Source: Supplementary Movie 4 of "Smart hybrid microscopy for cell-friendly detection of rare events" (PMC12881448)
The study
The authors watch living cultured COS-7 cells (African green monkey kidney) in phase-contrast, which needs little light. A neural network scores each new image for a chosen event, and the microscope adds fluorescence only when the score passes a threshold.

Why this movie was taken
It is an example of two-colour acquisition with a network trained to find contacts between mitochondria and spherical organelles. Left: phase-contrast (gray), with the above-threshold event score in orange; the paper identifies the tubular organelles as mitochondria. Right: fluorescence of lysosomes (LysoTracker, cyan) and lipid droplets (LipidTOX, magenta). The panel is black and labelled "inactive" when fluorescence is off. The paper is inconsistent about the LysoTracker dye (Red in the text and legend, Green in the Methods). No drug treatment is mentioned. One frame per second; printed clock 3 to 37 s in the usable frames. Scale bar 10 µm.

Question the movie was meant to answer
Where and when does the network report an event, and what do the lysosome and lipid droplet markers show at that place when fluorescence is recorded?

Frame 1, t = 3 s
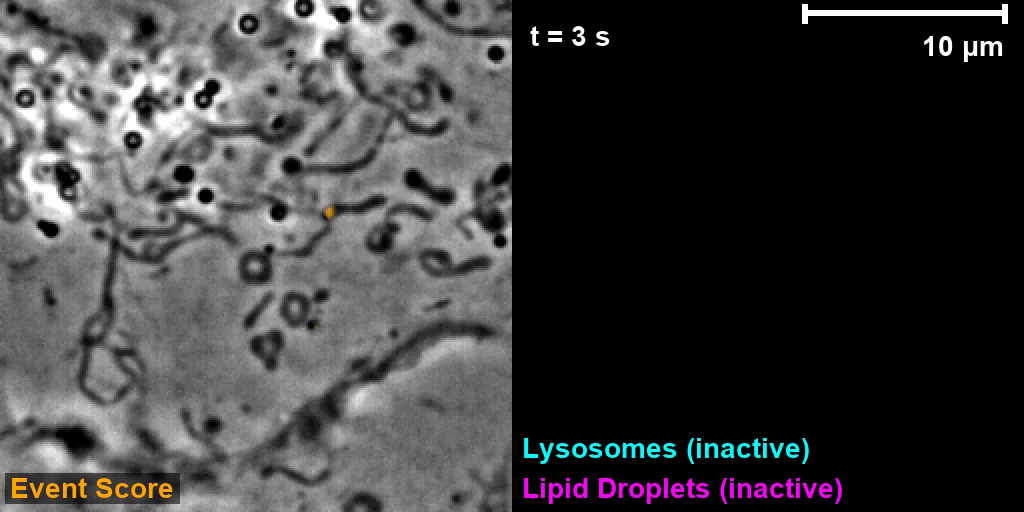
This thin region of a COS-7 cell holds a mitochondrial network crowded among spherical organelles. Mitochondria are mobile, and their tubules continually divide, fuse and touch other organelles. Work in other cells shows that lysosome contacts can mark sites of mitochondrial division and help exchange lipids and ions, while lipid droplets can pass fatty acids to mitochondria for oxidation or store surplus fat made nearby. The experiment asks whether such contacts can be recognised without labels, and then whether the sphere involved is an acidic lysosome (LysoTracker) or a neutral-lipid store (LipidTOX).

At 3 s the mitochondria form a mixed population of long, branched tubules, short separate rods and looped ends, so the network is neither fully fused nor fully fragmented. Compact, dense spheres, mostly just under 1 µm, cluster in the thicker, crowded part of the cell. Their strong phase contrast would suit lipid droplets, but phase alone cannot identify them; the paler rings could be vesicles or curled mitochondria. One dense sphere already sits at a tubule's tip, yet the network's clearest score falls on another mitochondrion, where a thick segment meets thinner ones, with no obvious large sphere touching it. Fluorescence is off, so the markers cannot yet settle what is there.

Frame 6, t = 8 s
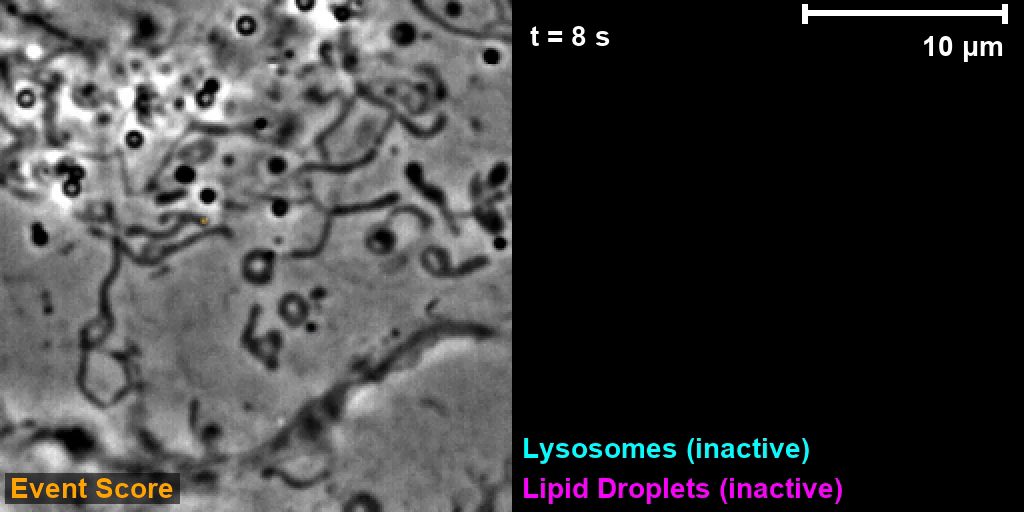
Contacts between mitochondria and spheres are being remade within seconds. The dense sphere that sat at a mitochondrial tip at 3 s draws away, moving about 0.7 µm and leaving a visible gap, so this was a brief touch or a weak tether. A second small sphere slides a similar distance the same way along a neighbouring tubule. Such steady travel suggests motor transport or drag by shared surroundings, probably microtubule-based, though neither motors nor tracks are visible.

Mitochondria also rearrange among themselves. A short rod swings and bends until it meets a compact neighbour, but phase contrast cannot separate fusion from overlap. In the crowded network, one tubule's end parts from the tubule beside it, from either separation of touching membranes or division.

The score at the first mitochondrial junction fades, flickers, and by 8 s a faint one sits on that newly exposed end, close to a dense sphere but not clearly touching it. Fluorescence stays off, so the spheres remain unidentified.

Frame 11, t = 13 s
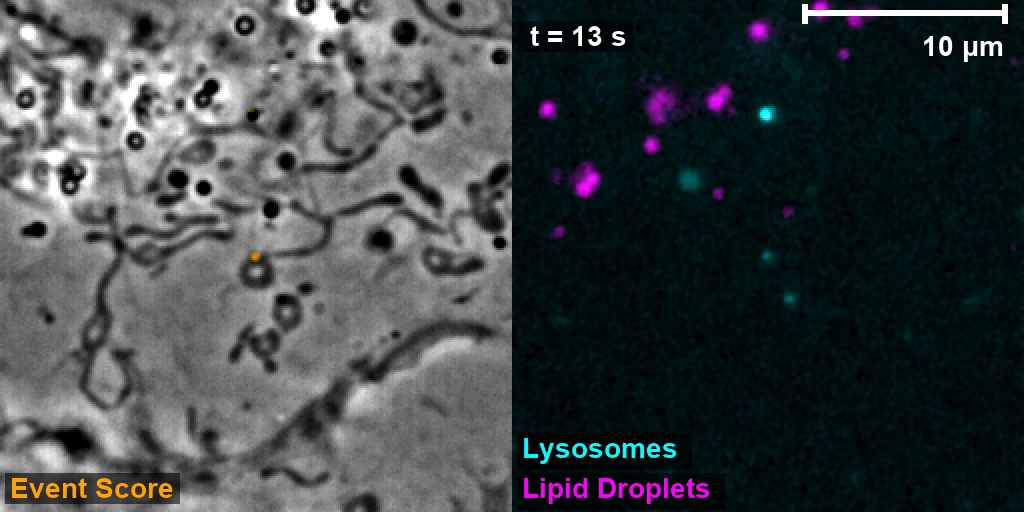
A small lysosome sits where a mitochondrial tubule meets a ring-shaped organelle, and the tubule's tip seems to follow it. At 13 s fluorescence shows a LysoTracker punctum exactly at the scored site with no LipidTOX, so this partner is an acidic organelle rather than a fat store. A matching dark dot has stayed within about 0.5 µm of this rim, beside the tip, since 3 s; it is probably a lingering neighbour rather than a new arrival. From 10 s it shifts about 1 µm along the rim while the tip advances the same way and the score, present from 11 s, stays with it. The ring could be a curled mitochondrion or a vesicle. A second dark dot crosses the lower ring, about 2 µm in three seconds, and also carries LysoTracker at 13 s. A fainter score lands on the brightest LysoTracker punctum, near a tubule in the crowded region.

LipidTOX strongly marks the clusters and bright-centred rings, so they are lipid droplets. Darkness is a poor guide to identity: the largest dark sphere nearby has faint LysoTracker and others carry weak LipidTOX or no clear signal. Elsewhere, a mitochondrial loop opens, by detachment or division.

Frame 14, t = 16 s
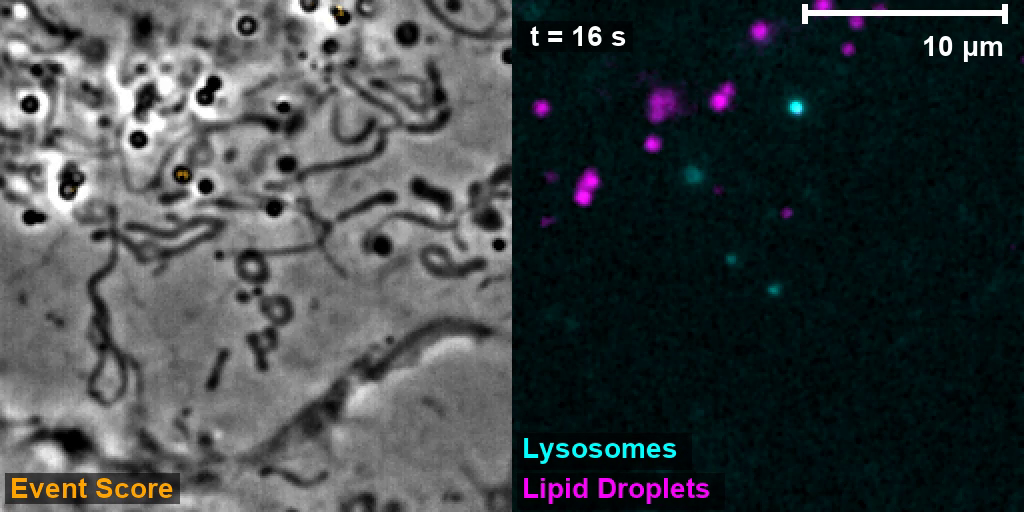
The small lysosome at the tubule-ring meeting point pulls away, and the mitochondrial tubule there seems to go with it. Its LysoTracker punctum stays at the ring's rim at 14 s, shifts slightly by 15 s, then jumps about 1.3 µm in one second, matched by a dark dot in phase. The tubule's curved arm has become thin and straight, reaching past the ring toward that dot. In other cells, mitochondria bound to a lysosome can move or stretch with it (PMC5670236), but in COS-7 cells motors also pull thin tubules straight out of mitochondria (PMC7478960). The second process may be at work close by: a thin branch about 2 µm long shoots from the same tubule's junction by 15 s with no LysoTracker punctum at its tip. Towing is therefore possible but not required.

The second lysosome shifts around the lower ring, and the brightest one accelerates, covering about 1.6 µm. Most LipidTOX droplets move much less. A mitochondrial rod also separates from the ring cluster by 14 s, by detachment or division.

The score leaves the first lysosome before its jump. At 14 s it marks the second lysosome beside the lower ring and, more strongly, an unmarked tail of the ring cluster. At 15–16 s it sits on the large, weakly LysoTracker-positive sphere, where no tubule visibly arrives, possibly a false alarm from changed focus.

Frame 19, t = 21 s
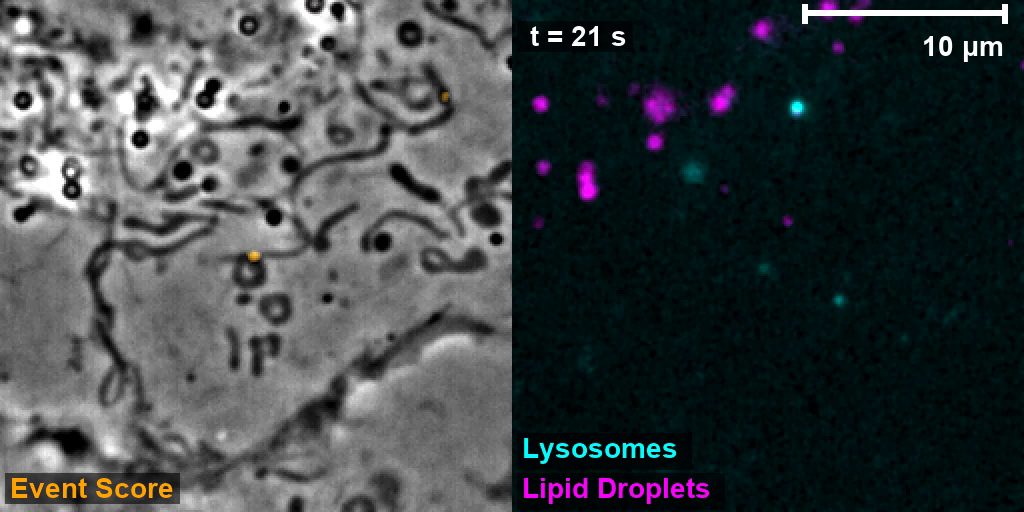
A lysosome leaves the lower ring in bursts. Its LysoTracker punctum barely moves until 17 s, covers about 2 µm in one second, slips back about 0.7 µm, then advances again to 21 s, accompanied by a dark dot in phase. Runs broken by reversal suggest motors on microtubules. No tubule visibly follows, so this lysosome is not towing a mitochondrion.

The first lysosome dims but lingers near the thin tubule's far tip at 17–18 s. By 19 s a faint punctum lies over the upper ring instead, almost 2 µm away, probably the same organelle returning. The tubule keeps its reach across the ring until 21 s without a visible lysosome at its tip, so a lysosome is not needed to hold it out. The nearby thin branch has retracted by 18 s. At 20–21 s the score returns where tubule and ring meet, with the weak LysoTracker punctum just beside it.

Elsewhere, a mitochondrial rod slides up to a junction, which scores at 19 s without either marker: probably mitochondria touching each other. The score also recurs on LipidTOX droplets at the edge of the crowded region at 17–19 s, some of its strongest values, yet no tubule clearly joins them. Another mitochondrion's free end folds alongside its neighbour by 21 s. LipidTOX droplets mostly stay put.

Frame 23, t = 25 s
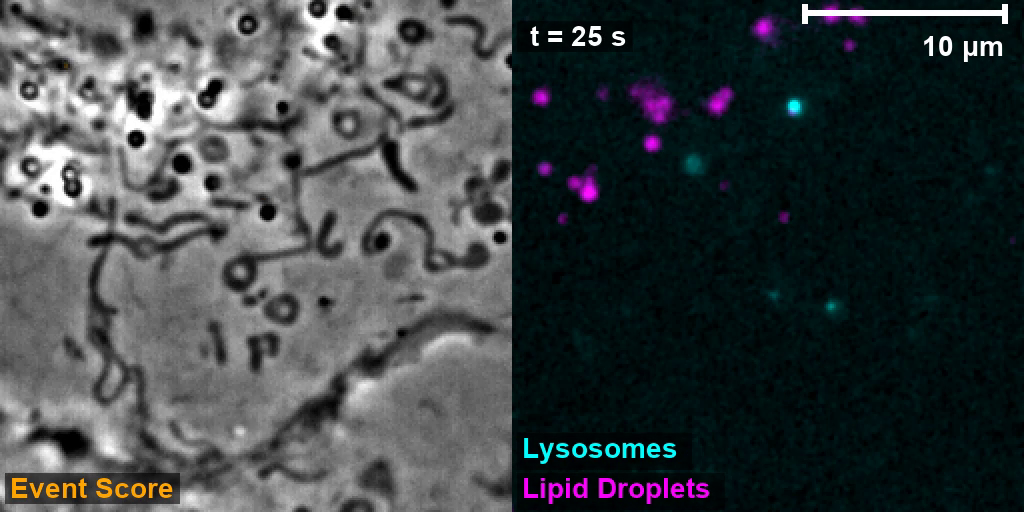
The thin mitochondrial tubule seems to become anchored to the upper ring. Its tip overshot the ring at 21 s; it then slackens, loses the overshoot and straightens, ending at the rim by 24–25 s as the ring shifts about 0.5 µm. A tether or fusion could explain this, but so could overlap. The weak LysoTracker punctum no longer sits there, and the score has gone although the tubule and ring still appear joined. The link therefore does not need a visible lysosome; a faint punctum now lies by the lower ring instead.

The departing lysosome oscillates within about 1 µm, as if stalled or tethered.

Other mitochondria rearrange without marked lysosomes. A long mitochondrion bends into an arch and its free end reaches the looped end of a neighbour by 22–23 s, staying there to 25 s. One end frees itself by 22 s and swings over 1 µm, a thick rod meets a branch by 24 s, and another folds into a hook. Fission and fusion remain unproven. Scores elsewhere are brief: one falls on a LipidTOX droplet at 22 s, another where two mitochondrial ends nearly meet at 23 s without either marker, and the faint one at 25 s has no clear marker.

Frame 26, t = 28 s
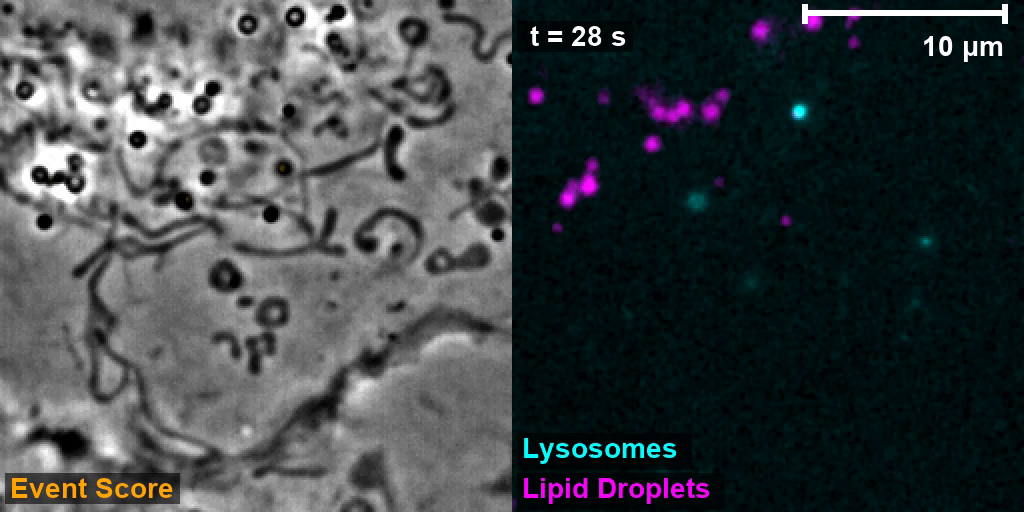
The large, weakly LysoTracker-positive sphere makes its first long journey, about 1.8 µm between 25 and 28 s, straight toward a pair of mitochondrial tubules while its neighbours hold their places. Motor transport would fit, but nothing here shows the motor. By 28 s only a narrow gap remains and the score falls faintly on the sphere.

The apparent anchor between the thin tubule and the upper ring gives way: a gap shows by 27 s and is about 0.5 µm at 28 s, so the join was probably overlap or a weak tether. The tubule's other end crosses a short mitochondrial rod, by touch, overlap or fusion.

The stalled lysosome escapes. Its LysoTracker punctum moves about 0.7 µm, 1.2 µm, then nearly 4 µm in successive seconds, if the last position is the same organelle. That suggests a motor run, ending beside the curled mitochondrion. The curl had already parted from its neighbour by 27 s, before any visible lysosome arrived, so this separation, by fission or detachment, shows no sign of lysosome involvement.

LipidTOX droplets are less static now: one cluster spreads into a chain, and another droplet joins a neighbouring group. The score marks a weakly LipidTOX-positive sphere beside a mitochondrion at 27 s, a possible droplet contact, and very faintly an unmarked sphere at 28 s.

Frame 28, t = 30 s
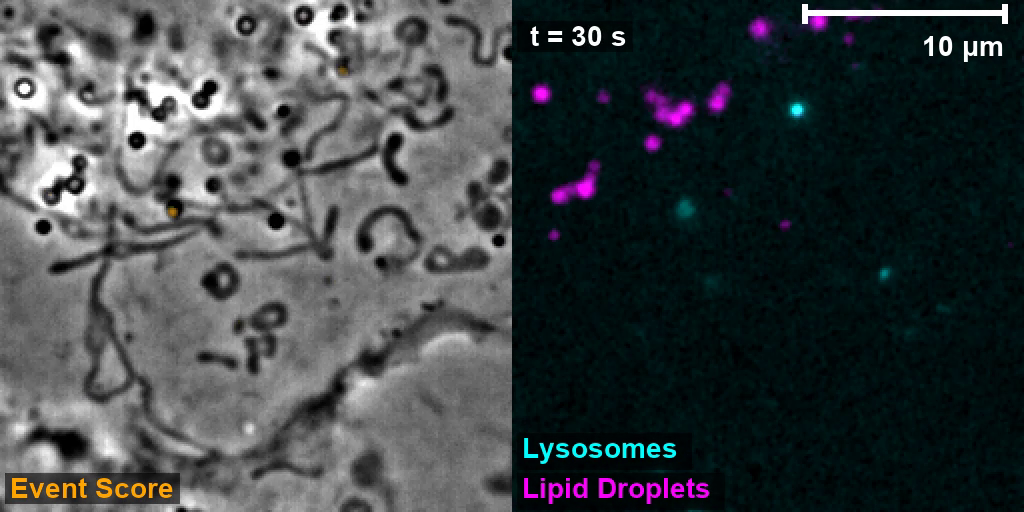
The large, weakly LysoTracker-positive sphere finishes its approach to the paired mitochondrial tubules. After the long move that ended at 28 s it creeps on about 0.3 µm, then 0.5 µm along them, and at 30 s the score falls on its side facing them. Unlike the 15–16 s score on this sphere, this one fits a real approach by an acidic organelle, though a narrow gap may remain. The tubules also straighten, and the free end of one swings out about 1.2 µm, so the mitochondria may be pulled or relaxing under tension while the sphere settles.

The fast lysosome pauses beside the curled mitochondrion until 29 s, then appears about 2.4 µm away near its lower edge, if it is the same punctum. The curl stays intact, so this visit causes no visible division. A faint lysosome crosses the upper ring to its far rim, matched by a dark dot, showing a mobile visitor rather than a fixed tether. Nearby, a hooked mitochondrial fragment unfolds without a clear marker.

At 29 s another score falls on a dense sphere beside a bent mitochondrion at the edge of the view, with neither marker.

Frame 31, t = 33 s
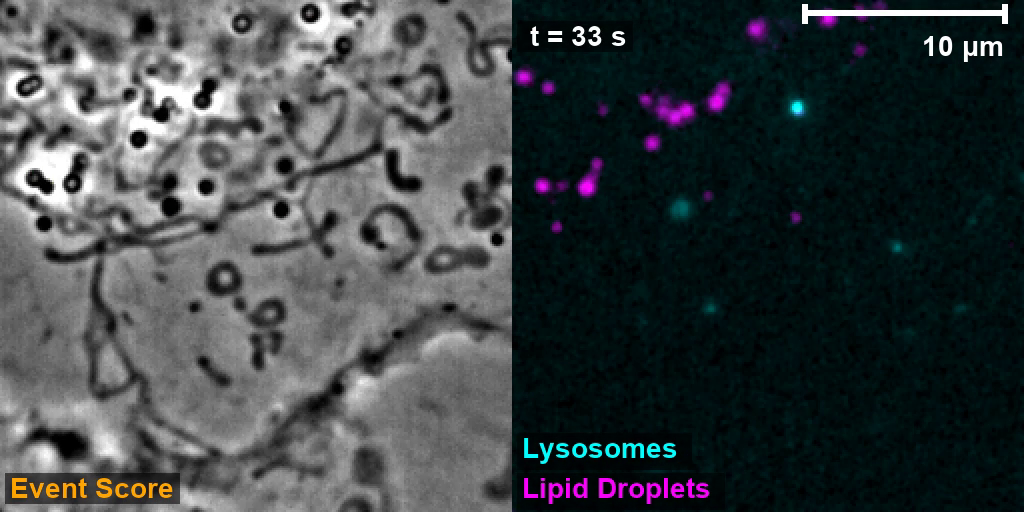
Acidic organelles visit mitochondria and rings briefly, without visibly changing them. The large, weakly LysoTracker-positive sphere stops beside the paired tubules: its score vanishes, returns at 32 s and is gone at 33 s while a narrow gap remains, so this is close apposition rather than proven contact. The fast lysosome crosses the curled mitochondrion within a second, pauses near its far rim, then doubles back almost 2 µm by 33 s, probably by reversing motors; the curl stays intact. The faint lysosome leaves the upper ring by 31 s and stops nearby, towing nothing visible.

A mitochondrial tubule beside the scored sphere swings into line with a neighbour by 32 s, forming one apparently continuous strand; fusion or overlap could explain this. Below it, a free mitochondrial end slides out about 0.9 µm, then recoils and bends.

LipidTOX droplets also separate. One apparent droplet resolves into two, probably stacked droplets parting rather than division. A score at 31 s falls within another droplet cluster, with no mitochondrion clearly visible, just before it spreads apart.

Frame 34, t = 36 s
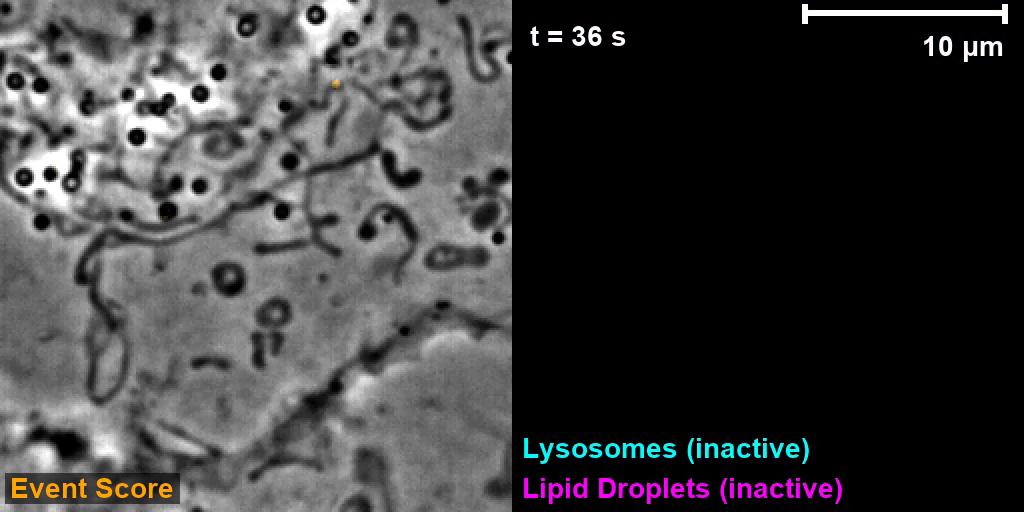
Mitochondria reshape while a lysosome runs past, but no lasting partnership appears. The fast lysosome turns and moves about 2 µm to the curled mitochondrion's upper rim at 34–35 s. The curl's lower end then springs open into a trailing tail, so its earlier stability was temporary. The lysosome was not at that end; release of stored bending seems as likely as a pull.

On the other side of the network, a strand parts from the long looped tubule by 34 s and the loop rounds up, through detachment or fission. Within the final second, a free mitochondrial end folds back by about 2 µm, with no LysoTracker punctum there just before. Over the same second one of the paired tubules comes away from the strand it had joined, leaving a free tip.

At 34 s the score returns to the large LysoTracker-positive sphere on its tubule-facing side, supporting renewed close apposition. At 35 s it marks the end of a turning mitochondrial rod without either marker, probably a false alarm. At 36 s it falls on a tubule that was a continuous arch at 35 s and now seems broken near its bend, with the score on one tip. Division or a shift out of focus could explain this; fluorescence is off, so any partner is unknown. LipidTOX droplets stay mostly in place through 35 s.

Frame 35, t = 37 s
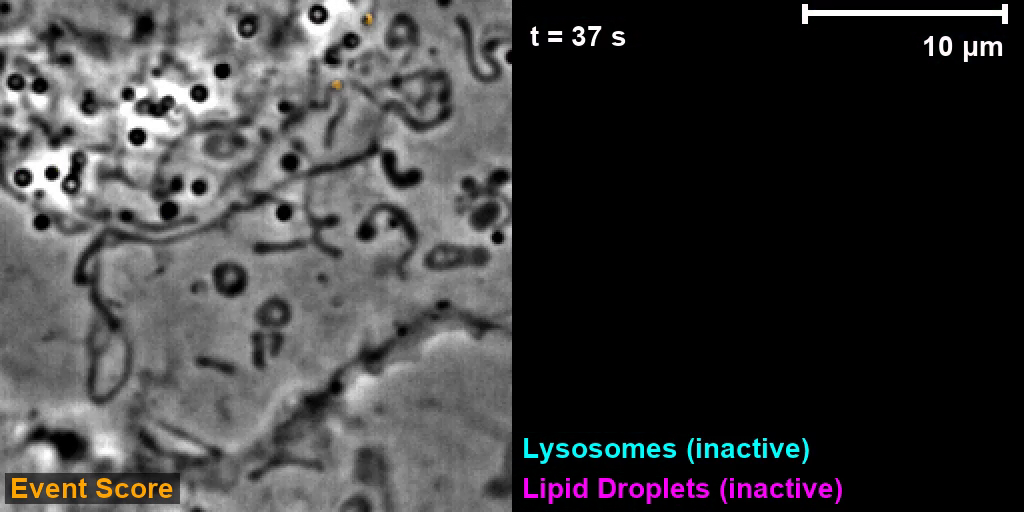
The organelles mostly hold their arrangement over this second, with small adjustments rather than new journeys. The large sphere that earlier carried weak LysoTracker stays beside its paired mitochondrial tubules across a narrow gap, with no clear score, so the two remain neighbours without proven contact. A short, separate mitochondrial rod straightens and shifts about 0.2 µm. The curled mitochondrion's trailing tail draws in slightly, and the looped tubule opens a little wider. Membrane tension or cytoskeletal forces could drive such bending, but nothing here separates them. The dense spheres move only 0.1–0.2 µm.

The score at the broken bend's tip persists from 36 s, and the gap is still open, which makes a one-frame error less likely but does not prove contact or division. A second score appears on a small dense sphere at the edge of the droplet-rich region; no tubule visibly touches it. Fluorescence is off, so neither site's partner can be identified. Where the markers were recorded, scores fell variously on lysosomes, droplets and unmarked junctions, so the score nominates possible contacts rather than identifying them.

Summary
In this thin part of a COS-7 cell, mitochondria form a mixed network of tubules, rods and loops that bends, parts and rejoins within seconds, while lysosomes and lipid droplets move among them. Known work links such contacts to mitochondrial division and lipid exchange, but in HeLa cells only 3 of 100 lysosome-mitochondrion-ER contacts led to division and most untethered (PMC8429648); this movie shows proximity, not those outcomes. A small lysosome lingered where a tubule met a ring-shaped organelle, moved off by 16 s with the tubule stretching after it, and probably returned by 19 s; the tubule stayed extended without it and parted from the ring at 27–28 s. Another lysosome left the lower ring in bursts, stalled, then ran several micrometres, doubled back and turned (17–35 s), probably on microtubule motors. A large sphere with weak LysoTracker signal travelled about 1.8 µm toward paired tubules at 25–28 s, closed in by 30 s and stayed close. Most LipidTOX droplets moved less, though some clusters spread after about 27 s. Mitochondrial ends aligned into an apparently continuous strand by 32 s; at 36 s a curled mitochondrion opened and another tubule seemed to break. Fusion and fission remain unproven.

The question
Partly answered. The network scores brief, shifting sites: tubule ends, junctions and spheres. At 11–13 s the score sat at the tubule-ring meeting point, where fluorescence at 13 s showed LysoTracker without LipidTOX. At 14 s it marked a second lysosome beside the lower ring. At 15–16 s it marked the large LysoTracker-positive sphere with no tubule arriving, but at 30, 32 and 34 s it marked that sphere beside tubules, a plausible lysosome approach. Of 33 scored patches between 13 and 35 s, ten lay on LipidTOX droplets, mostly at the edge of the view at 14–19 and 22 s with no clear tubule; eight lay on LysoTracker. At 27 s one fell on a weakly LipidTOX-positive sphere beside a mitochondrion. Most others, such as those at 17, 19, 23, 29 and 35 s on mitochondria or unmarked spheres, had neither marker. Scores at 3–12 and 36–37 s were made with fluorescence off. Contact itself is below optical resolution.

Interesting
1. The brightest LysoTracker punctum, after moving about 1.6 µm by 16 s, occupies almost the same place at 16, 25 and 33 s near mitochondrial tubules, and its dark dot is still there at 37 s. It may be docked. I am confident it is parked, but unsure to what. Microtubule, ER and mitochondrial labels, or a split-fluorescent contact reporter, could show its partner.

2. Two ring-shaped organelles persist throughout without clear ring labelling by either marker, while small lysosomes visit and leave their rims. They could be curled mitochondria or endocytic vesicles; the visits could be exchange or chance. Their persistence is clear, but their identity is uncertain. A mitochondrial dye, Rab7 or LAMP1, and fed fluorescent dextran would distinguish these.

3. Mitochondria separate, swing and recoil without a visible lysosome at the site, as at 27 s, and a thin branch about 2 µm long shot out at 15 s and was gone by 18 s. Kinesin-driven tubulation is known in these cells (PMC7478960), and stored bending or cytoskeletal pull may suffice elsewhere; confidence is moderate, since unlabelled lysosomes could be missed. Drp1 imaging, matrix photoactivation and microtubule or actin disruption would separate fission, detachment and mechanical release.

